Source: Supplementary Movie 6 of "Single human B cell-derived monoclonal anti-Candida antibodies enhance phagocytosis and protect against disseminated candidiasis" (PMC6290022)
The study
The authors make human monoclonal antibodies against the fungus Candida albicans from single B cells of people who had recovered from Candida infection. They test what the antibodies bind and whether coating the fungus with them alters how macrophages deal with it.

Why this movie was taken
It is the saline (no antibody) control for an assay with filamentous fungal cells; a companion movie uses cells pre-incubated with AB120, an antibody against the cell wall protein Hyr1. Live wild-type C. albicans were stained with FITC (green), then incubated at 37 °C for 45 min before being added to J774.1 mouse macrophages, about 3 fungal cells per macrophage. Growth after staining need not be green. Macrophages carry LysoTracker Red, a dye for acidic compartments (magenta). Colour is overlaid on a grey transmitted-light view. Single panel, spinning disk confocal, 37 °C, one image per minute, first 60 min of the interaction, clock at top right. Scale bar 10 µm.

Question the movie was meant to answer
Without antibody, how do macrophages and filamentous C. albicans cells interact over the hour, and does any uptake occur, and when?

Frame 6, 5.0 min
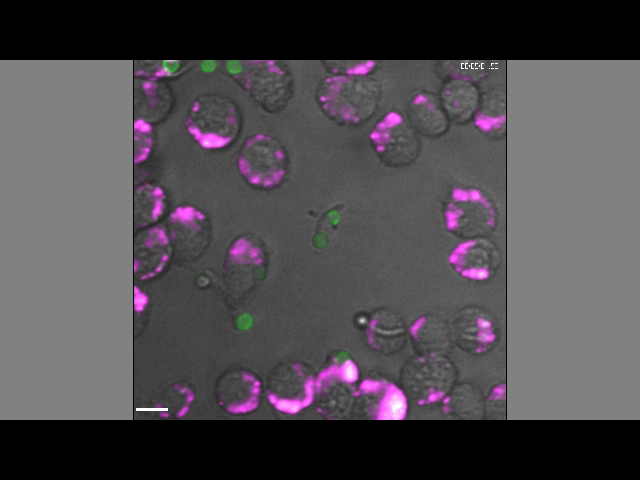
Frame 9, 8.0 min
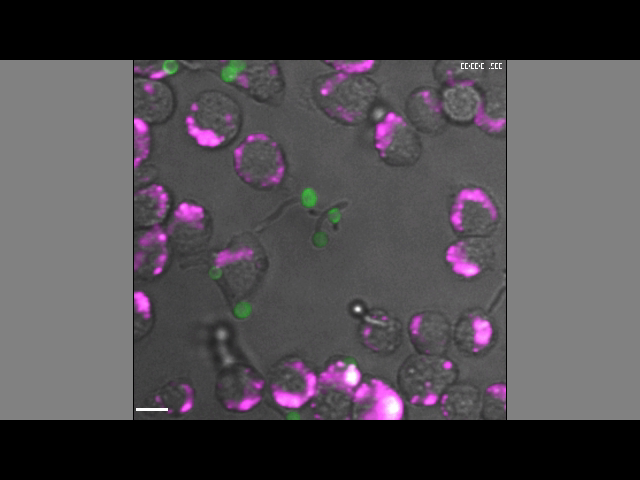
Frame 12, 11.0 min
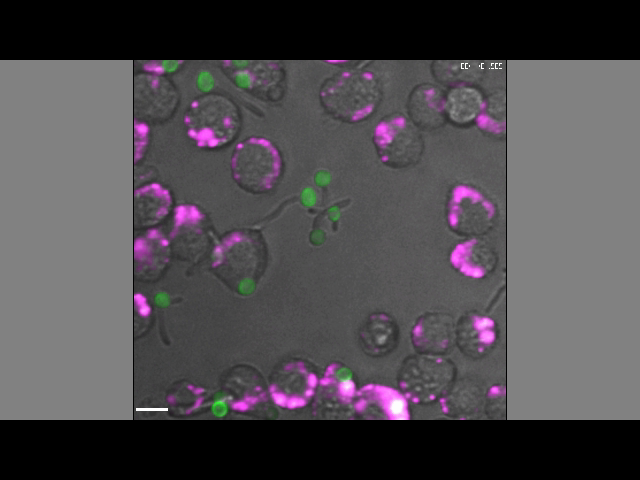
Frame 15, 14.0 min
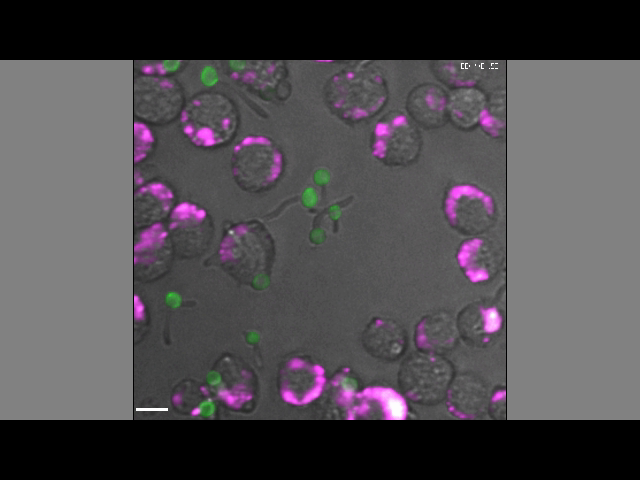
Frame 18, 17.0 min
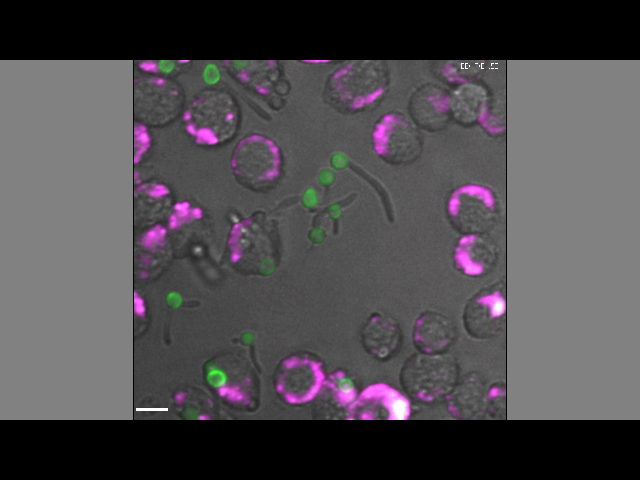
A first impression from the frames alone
A captured filament seems to be turned end for end during uptake. At 5 to 8 min the fungal mother lies outside the upper-left side of the macrophage, with its hypha running across the cell away from it. At 10 to 11 min only a bright refractile spot remains near the cell centre, as expected for a rod seen end on. By 13 to 15 min a ring of mother size sits at the lower-right margin. At 21 min a stiff tip emerges at the upper-left pole. If this is one fungal cell, its polarity reversed within about five minutes inside a phagocyte no longer than the prey. Inference: prey was stood upright and laid down reversed, by uneven cup pulling or by rolling of the whole macrophage. The notes describe uptake but not the inversion.

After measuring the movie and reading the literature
Captured fungus flips over a macrophage during uptake
In one of four uptakes that could be followed, a macrophage holding a short Candida filament had it swing over the top of the cell and end up facing the opposite way within about five minutes; what turned it cannot be told from this movie.

What is missing comes first: this movie cannot show what turned the prey. It has one focal plane, one image per minute, no stain on the hypha and no fixed landmark in the macrophage. The event was seen once among 4 filament uptakes that could be followed (1 of 3 here, 0 of 1 in Movie 7).

A fungal filament that a macrophage has caught is usually pictured as going in the way it was first held. From 4 to 8 min the round mother cell of one Candida albicans filament hangs outside the upper-left edge of a macrophage, its hypha running rightward across the cell. The mother then crosses: top at 9 min, near the centre at 10-11 min, lower edge by 12-15 min. Its bearing goes from about 150 to about -70 degrees in steps of 2.6-7.8 um per minute. A bump appears at the upper-left margin at 13 min and a stiff tip projects there at 21 min. Mother-to-tip length is about 14 um before and 16 um after, as for one slowly growing cell.

The obvious objection is a second fungus. Body contrast in the lower half of the macrophage stays at 5-10 through frame 11 and is 41 at frame 12, while the upper signal drops from 76 to 19; two bodies never appear together. Drift is negligible.

The path goes over the top. While crossing, the mother has the bright centre and dark halo of cells still settling onto the dish, and it returns to a ring as it comes down. At 9 min the hypha is foreshortened to a spot about 4 um away. That it stood nearly upright is inferred.

The driver stays open. LysoTracker-labelled compartments moved from left to top while the mother went to the bottom, which is awkward for a rigid roll. But they also left the plane, and later gathered on the mother's side. A neighbour without any flip lost its signal as well some minutes later, so this is weak evidence either way. Cup pulling, partial rolling and toppling all remain.

The source paper reports time to engulfment and migration, not prey orientation. Earlier work scored orientation at contact and its effect on speed, showed hyphal folding, and noted reorientation of bacterial filaments. I found no end-for-end reversal of a Candida filament in these searches, which covered open papers only. It is a real, single, modest extension: in this case the orientation at contact did not predict the final one.

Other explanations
1. A different fungal cell at the lower pole: about 5%. No second body in f4-11, no leftover after f12, continuous path.

2. Whole-macrophage rolling carried a bound filament: about 35%. For: cell rounding, LysoTracker loss from the plane, and its return on the mother's side at about f20-22. Against: the signal sits at the top while the mother is already down, and returns about 6 min later. Neither is decisive.

3. Folding or bending of the hypha rather than rigid turning: about 10%, as an addition. There is a kink at f8 and folding is published (PMC8053999); the tip nevertheless ends opposite the mother.

4. Toppling or flow acting on a mother already raised above the plane: about 15% as main driver. It does not by itself explain enclosure on the far side.

5. Drift, splice or stage jump: excluded over f5-22.

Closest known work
Nearest: PMC3305454 (Lewis 2012; passages read; same macrophage line). C. albicans germ tubes are taken up yeast-end on, tip-end on, side-on or at an angle, with effects on speed. Differs: the passages score orientation at contact. Left as new: one filament changing orientation end for end during uptake.

PMC8053999 (Bain 2021; passages read): macrophages fold engulfed hyphae with actin-myosin. Differs: bending; 'rotat', 'orient' and 'flip' gave no match.

PMC11410268 (passages read): says, citing Prashar 2013, that macrophages reorient Legionella filaments to find a pole. Differs: bacteria, before engulfment. Prashar 2013 (PMC3871431) could not be opened; Moller 2012 is known only from that reference list.

PMC9512794 (passages read): phagosomes holding 1 um sensor beads rotate. Differs: beads, not a filament about as long as the cell.

PMC5897098 (passages read): frustrated phagosomes on hyphae; no reorientation in the passages returned.

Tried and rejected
An automatic brightest-point tracker lost the mother at f10 and jumped to a bright neighbour after f19; positions there were set by eye. The two-cell reading was rejected by the blob test, and drift by registration. LysoTracker as a test for or against rolling was rejected as not decisive: it moves by itself, leaves the plane, and dips in an unaffected neighbour too. A search for a second reversal among uptakes in the main movie and Movie 7 found none. Crowded groups were left out of the count.

